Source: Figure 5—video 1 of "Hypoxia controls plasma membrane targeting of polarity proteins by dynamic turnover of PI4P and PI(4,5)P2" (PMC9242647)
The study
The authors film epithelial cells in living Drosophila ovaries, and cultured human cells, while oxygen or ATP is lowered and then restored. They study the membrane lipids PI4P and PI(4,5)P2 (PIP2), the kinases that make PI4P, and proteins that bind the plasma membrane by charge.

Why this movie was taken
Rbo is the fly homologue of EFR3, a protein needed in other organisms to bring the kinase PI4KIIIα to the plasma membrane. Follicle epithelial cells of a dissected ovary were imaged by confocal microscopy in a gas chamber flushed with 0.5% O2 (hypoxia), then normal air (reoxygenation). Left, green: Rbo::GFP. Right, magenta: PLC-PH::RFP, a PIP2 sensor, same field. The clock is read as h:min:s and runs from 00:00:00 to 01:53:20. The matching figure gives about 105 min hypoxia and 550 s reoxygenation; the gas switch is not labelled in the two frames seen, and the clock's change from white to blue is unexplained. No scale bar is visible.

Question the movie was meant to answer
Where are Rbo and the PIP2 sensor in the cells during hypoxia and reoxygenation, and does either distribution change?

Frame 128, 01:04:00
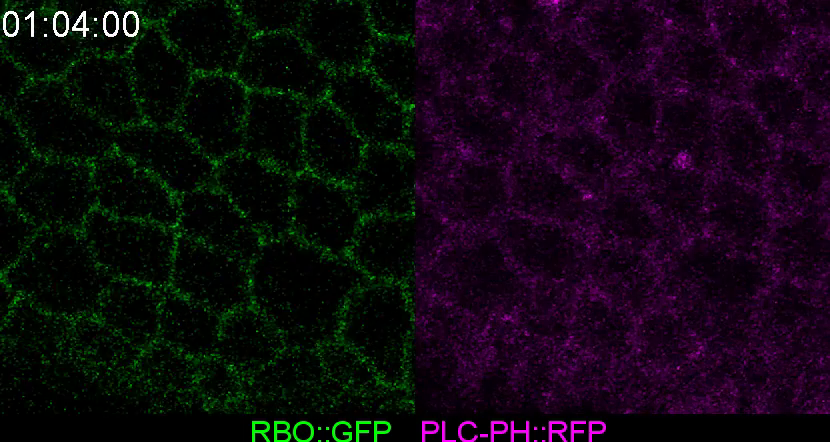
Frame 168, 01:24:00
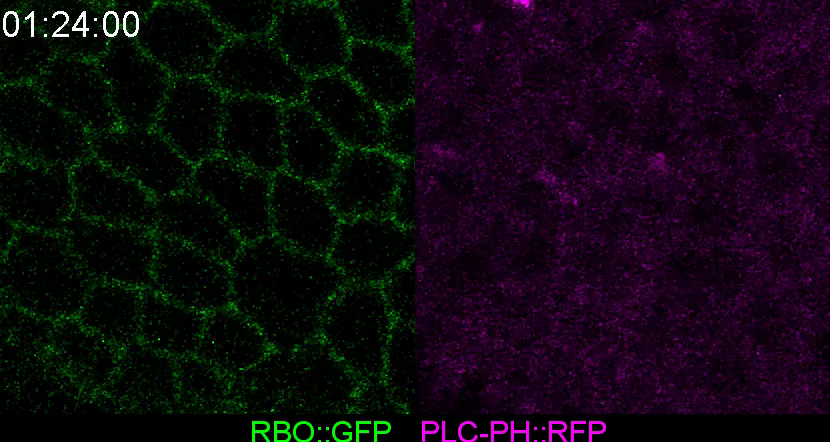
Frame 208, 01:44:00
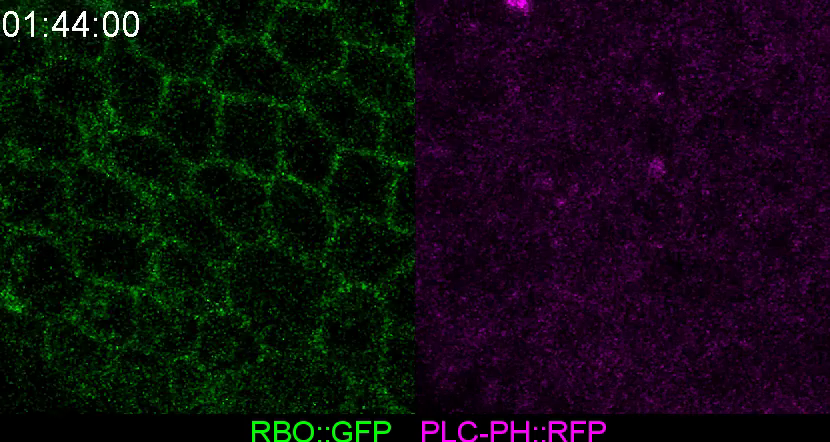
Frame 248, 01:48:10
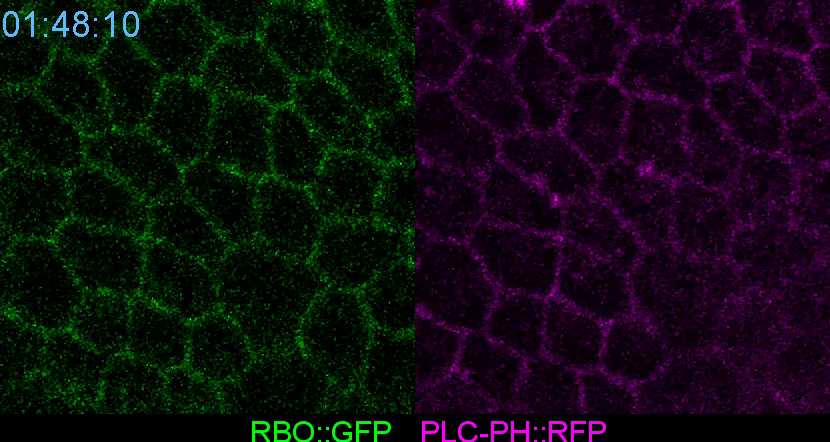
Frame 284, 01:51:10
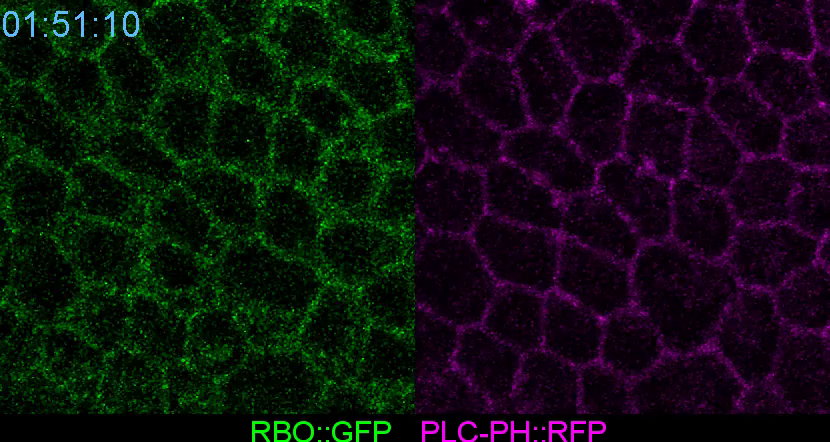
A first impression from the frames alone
GFP channel brightens about two minutes before PIP2 sensor recovery, with its brightest patches on the side that recovers first. Seen: between 01:42 and 01:44, before the clock changes colour and while PLC-PH is still dispersed, the GFP channel gains signal in borders, cytoplasm and probable nuclei. Rbo outlines persist. The extra-bright patches at 01:44 lie mostly on the left side, including the lower left, where PLC-PH borders first reappear by 01:45:40 to 01:45:50. Known: oxidised flavins fluoresce in this range and dim in hypoxia. Inference: the rise could be an oxygen-arrival signal, reaching the tissue before the lipid kinases restart, with air arriving slightly before the clock marks it. Against this, flavin signal should largely spare nuclei, and part of that side was already hazy from a grazing focal plane. A detector-setting or background change is also possible.

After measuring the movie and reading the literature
Green glow returns before membrane lipid sensor does
When air returns to oxygen-starved fly ovary cells, a weak green glow spreads across the tissue, probable nuclei included, before the lipid sensor goes back to the cell membrane; it may be the cells' own oxygen-sensitive fluorescence rather than the tagged protein moving, but that cause is untested.

What could not be tested comes first: no untagged tissue, spectrum or gas-valve log exists here, so the cause is inferred.

The observation holds. Green signal was flat until 01:42, then rose by about two thirds over two one-minute frames, in 16/16 measured cells. PLC-PH borders began to return at about 01:45:40, and 36/36 blocks reached half recovery after the rise.

The onset is not Rbo moving. Border, cytoplasm and probable nucleus each gained about 9-10 grey levels, and border-to-centre contrast stayed the same. Rbo leaving would dim borders; a brighter fluorophore would raise borders most. Contrast did fall by about 15-20% over the next two to three minutes, so some later Rbo loss or defocus is not excluded. The step is not a detector change: a nearly empty wedge stayed dark while equally dark tissue brightened, and noise against signal did not shift. RFP rose slightly as well.

A similar rise occurs in two Lgl::GFP movies, in 38/38 nuclei and 36/36 nuclei, with cytoplasm-to-nucleus contrast almost unchanged. It leads Lgl's return by about three minutes in one and under a minute in the other. The other three movies opened show no clear step; their bright reporters make them weak controls. Nuclei dimmed on entering hypoxia in Fig 5 video 4, but not clearly in Fig 4 video 1, where the added signal also faded as Lgl recovered.

The best reading, about 65%, is endogenous oxygen-dependent fluorescence, probably oxidised flavoproteins. That 488 nm signal follows oxygen in mouse cortex, and FAD signal does in brain slices. The authors' plot shows ATP recovering several minutes after air. Nuclear signal is awkward for flavin and may be out-of-focus germline light.

The spatial claim fails as prediction. The left brightens slightly more, but the patches fade and coincide with outline changes that suggest refocusing. Neither amplitude nor onset correlated with recovery.

The passages read do not discuss the rise, but Fig 5 supplement 1 shows green haze in air and a small step down in Rbo PM Index. The index subtracts only the minimum pixel, so added tissue background could lower it. What is left as new is a caution for dim GFP reporters across oxygen changes in this tissue.

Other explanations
Detector gain, offset or stray light, 4%: for, sudden, nearly uniform, RFP slightly up; against, empty wedge stays dark, noise relation unchanged, no row step, repeats in two movies.
Focus or tissue shift when gas flow changes, 15% as main cause (likely for the transient left patches): for, outlines change at lower left at frames 208-214, tissue enters the wedge by frame 214, border contrast falls afterwards; against, registration is steady at onset, the rise lasts, and nuclear contrast is kept in two Lgl movies.
Rbo::GFP leaving the membrane, 4% for the onset: against, borders brighten, contrast is kept at frame 208, and Lgl movies show a rise too. A partial Rbo loss after frame 208 is not excluded, since contrast fell by about 15-20% by frame 230.
GFP itself brightening (pH or oxygen-dependent maturation), 8%: for, oxygen-linked; against, the step is additive where a brighter reporter would scale, and GFP in HEK cells does not change.
Other oxygen-linked autofluorescence or medium background, 4%: oil background is opposed by the dark wedge.

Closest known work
Nearest opened: PMC6125806: confocal 488 nm endogenous green flavoprotein fluorescence in mouse cortex depends on inspired oxygen. Same: colour, excitation, oxygen dependence; differs: untagged mouse brain, mitochondrial origin tested with drugs. What is left as new: such a rise as background in GFP movies of fly follicle cells, ahead of reporter return, in 3 movies.
PMC7312830 (opened): FAD signal in brain slices shifts to the reduced state in mild hypoxia and is timely coupled to oxygen supply. Same: direction and coupling; differs: tissue, no reporter.
PMC3471854 (abstract only): flavin-like autofluorescence in GFP filters calls for negative controls. Same: caveat; differs: Leishmania, no oxygen change.
PMC9242647 (source): same data, rise not discussed in the passages read.

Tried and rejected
Correlation of rise size or onset with sensor half-recovery: none significant in the main movie (36 blocks, 16 cells) or in Fig 5 video 4 (36 blocks, rho 0.20 onset, -0.09 amplitude). In the main movie the rise spans only two one-minute frames, so onset is a weak test. A moving front: 3/16 right-hand cells lagged at frame 206, but onset did not correlate with position (rho -0.27, p 0.31). The second green rise after about frame 255 (ring 17 to 27) was not pursued: its noise relation differs, so changed acquisition or compression cannot be ruled out. No source-data spreadsheets or raw files were available.

